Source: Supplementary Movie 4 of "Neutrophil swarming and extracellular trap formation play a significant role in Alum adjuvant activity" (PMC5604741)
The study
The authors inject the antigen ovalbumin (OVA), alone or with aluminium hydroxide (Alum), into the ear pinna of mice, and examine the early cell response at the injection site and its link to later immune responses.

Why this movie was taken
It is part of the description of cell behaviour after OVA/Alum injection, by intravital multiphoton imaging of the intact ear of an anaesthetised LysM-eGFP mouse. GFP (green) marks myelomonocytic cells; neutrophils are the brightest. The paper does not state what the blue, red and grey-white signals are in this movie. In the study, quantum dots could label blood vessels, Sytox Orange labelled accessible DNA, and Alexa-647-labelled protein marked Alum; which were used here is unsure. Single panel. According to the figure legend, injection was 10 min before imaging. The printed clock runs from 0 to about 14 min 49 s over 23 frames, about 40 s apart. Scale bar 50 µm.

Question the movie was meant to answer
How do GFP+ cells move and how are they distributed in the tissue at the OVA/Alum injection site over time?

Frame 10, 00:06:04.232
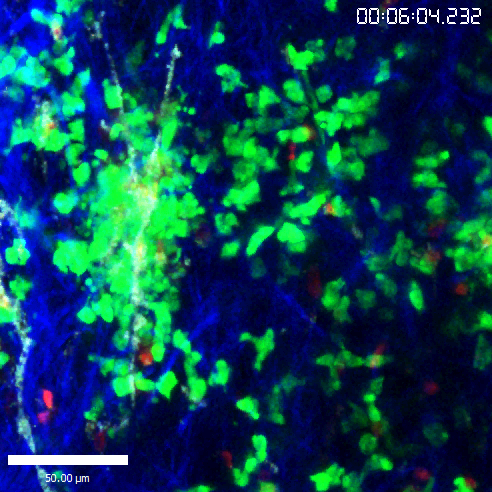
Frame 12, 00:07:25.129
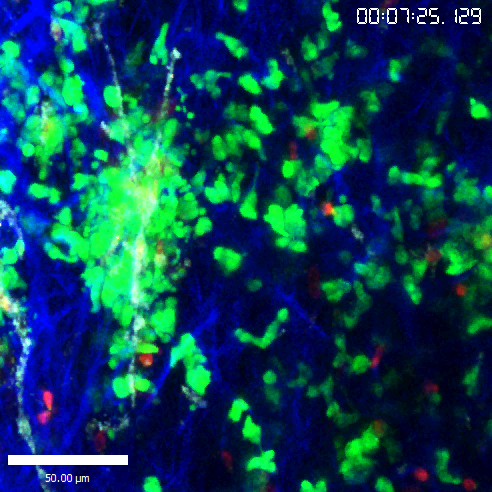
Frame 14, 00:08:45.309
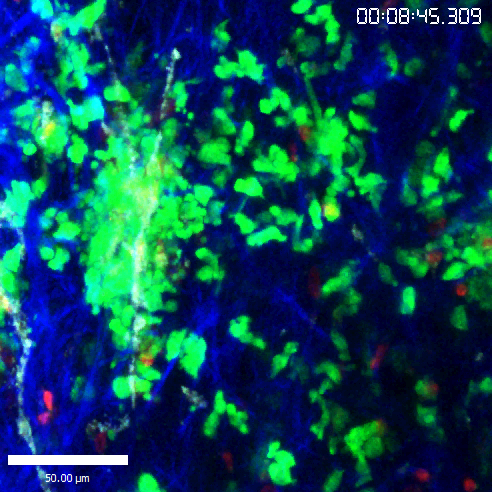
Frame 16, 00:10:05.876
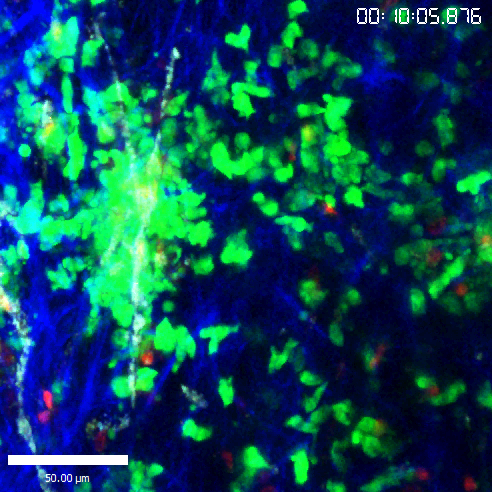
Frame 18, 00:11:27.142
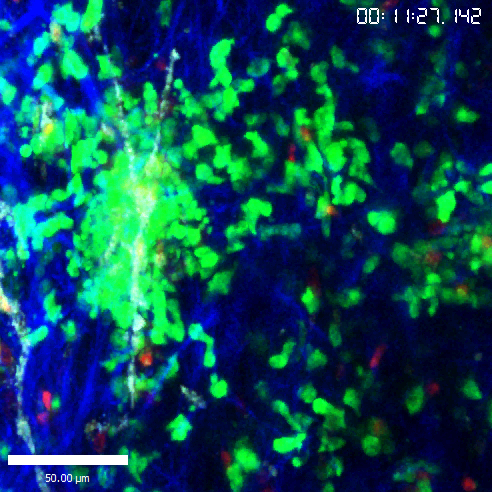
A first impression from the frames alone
Dim GFP+ straight segments appear successively farther along one line, as if one slender cell travels inside a narrow channel or capillary. Seen: a dim, straight, parallel-sided GFP+ segment lies above the cluster at about 6:04 to 9:25. A similar one lies between the upper and base bodies at about 11:27, and another extends below the base body from about 12:07. By 14:08 its far end is farther along and its near end has withdrawn. All fall roughly on one line with the granular fragment. By rough reading the sequence covers about 70-80 µm in 8 min, a plausible crawling speed. The notes treat a fixed track and a late process separately. Inference: they could be one very elongated LysM-GFP+ cell moving in a confined lumen, such as a patrolling monocyte or a neutrophil in a capillary, or a guidance channel used by several cells. The segment is not distinct at about 10:05 to 10:46, so continuity is unproven. Drift in depth along a tilted hair or vessel would look similar, although granular fragments near both ends stay visible.

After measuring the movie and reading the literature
Thin cell segments reuse one possible hidden path
At one vaccine-adjuvant injection site in a mouse ear, three thin GFP-labelled cell segments about 2-2.5 µm wide appeared at different times on parts of what may be one gently bent path, as if white blood cells squeezed through a narrow channel, but no channel or vessel was seen.

The first reader saw dim, straight GFP+ segments that seemed to move down one line through the smaller cell cluster in an Alum-injected ear, and suggested one slender cell in a capillary.

No vessel label, z-stack or cell-type marker is available for this path, so channel, capillary and identity are untested.

What is seen is three events in a single tissue field. In this movie, an upper and a lower segment are green-only and, where fitted cleanly, about 2 µm wide. Tissue landmarks hold still until the last frame, which was excluded, so focus drift along a hair does not explain them. The third event is in Movie 2, which registers onto this movie at half scale (r = 0.86) and so shows the same tissue.

The single-traveller story fails. The upper segment stays in place for about four minutes and then vanishes. The lower one does move: its front advances about 14 µm in one interval, roughly 21 µm/min, and its rear then leaves the base body. The two are not on one straight line, missing by about 11 µm, and the link between them at frame 18 is weak.

The Movie 2 segment grows upward from the same red base body, about 8 and then 6 µm per frame, and persists. Mapped here, it fills the stretch above the base body, almost in line with the lower segment but advancing the other way. With the frame-10 trace this suggests a gently bent fixed path nearly 100 µm long, used at different times by different cells. I give this about 50%.

Several measurements weaken it. Both moving segments start at the red base body, so cells anchored there could send out processes that line up without any channel. Their angles differ by several degrees. An automatic line search put hits on the path in 12 of 23 and 12 of 22 frames, more than 39 of 39 and 38 of 39 shifted paths, but the path was drawn from the segments themselves and the search also picks up ordinary cells. There is no repeat in independent tissue.

A capillary is my favoured form of track, at about 35%. Neutrophils drawn out like sausages, crawling back and forth in skin capillaries, are known around S. aureus beads and rare around sterile ones (PMC4192594). A similar speed is reported for confined neutrophils (PMC7220926). The source paper reports linear motion as a population statistic; none of its figures shows narrow tracks or intravascular cells.

What would remain new is the setting, sterile Alum beside a swarm. The original stacks with the quantum-dot channel, if recorded, would decide it.

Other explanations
1. Processes or rear tethers put out by cells at the base body or swarm, no channel: about 25%. For: both moving segments (2 of 2) begin at the red base body; frame 19 tapers from a bright body; the Movie 2 process grows then stays. Against: the lower segment separates from the body by frames 20-21; uniform width; opposite growth on nearly one axis.
2. Fixed track but extravascular (collagen gap, nerve, needle/Alum tract): about 15% (part of the 50% above). For: granular strands run roughly the same way; no vessel label. Against: no blue fibre coincides.
3. Unrelated elongated cells that line up by chance: about 15%. For: elongated cells are common here, and in the line search one of 39 shifted axes in Movie 2 scored higher (15 versus 12 frames). Against: no shifted axis reached 12 in both movies.
4. One cell travelling the whole line (reader): about 5%. Against: upper segment fixed for ~4 min, not collinear, no continuity at frames 16-17.
5. DNA strand (NET): under 5%. No red or grey signal on the axis; which dye was used is unsure, so not fully excluded.
6. Tilted hair or focus drift: under 3%. Green only, landmarks steady.

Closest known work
Nearest, opened: PMC4192594. Around S. aureus beads in mouse skin, neutrophils 'elongated like sausages' crawl back and forth linearly inside capillaries under 10 µm, shown by PECAM-1 and 3D stacks; about 7.5 crawling per 10 capillaries, versus fewer than one per 10 with sterile beads. Same: elongated shape, linear path, both directions. Differs: infection and a labelled vessel there; sterile Alum and no vessel label here. What is left as new: only the setting (Alum) and the passage by a swarm, if a vessel is confirmed.
PMC7220926 (opened by keyword passages): neutrophils in liver and lymph-node capillaries and in channels, ~20 µm/min in confinement; differs in organ and question (branch choice).
Not opened, abstracts only: PMC13419584 (lung capillary deformation), PMC8485030 and PMC5742122 (patrolling monocytes), PMC7589265 (Alum and human neutrophils ex vivo). My searches found no report of capillary crawling near Alum.

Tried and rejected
Kymograph with offset lines: bright ordinary cells dominate, so continuity not shown. Drift: rejected for frames 1-22. Hair/autofluorescence: rejected, green only. One straight line: rejected. Continuity through the cluster, frames 16-18: not established. First line search returned no output; the faster version ran but is unspecific, and its axis was chosen afterwards. Elongated cell at frames 6-9 (x~345) lies ~17 px off the track, not counted. Movie 1 elongated cells lie beside the grey band, so prove no lumen.

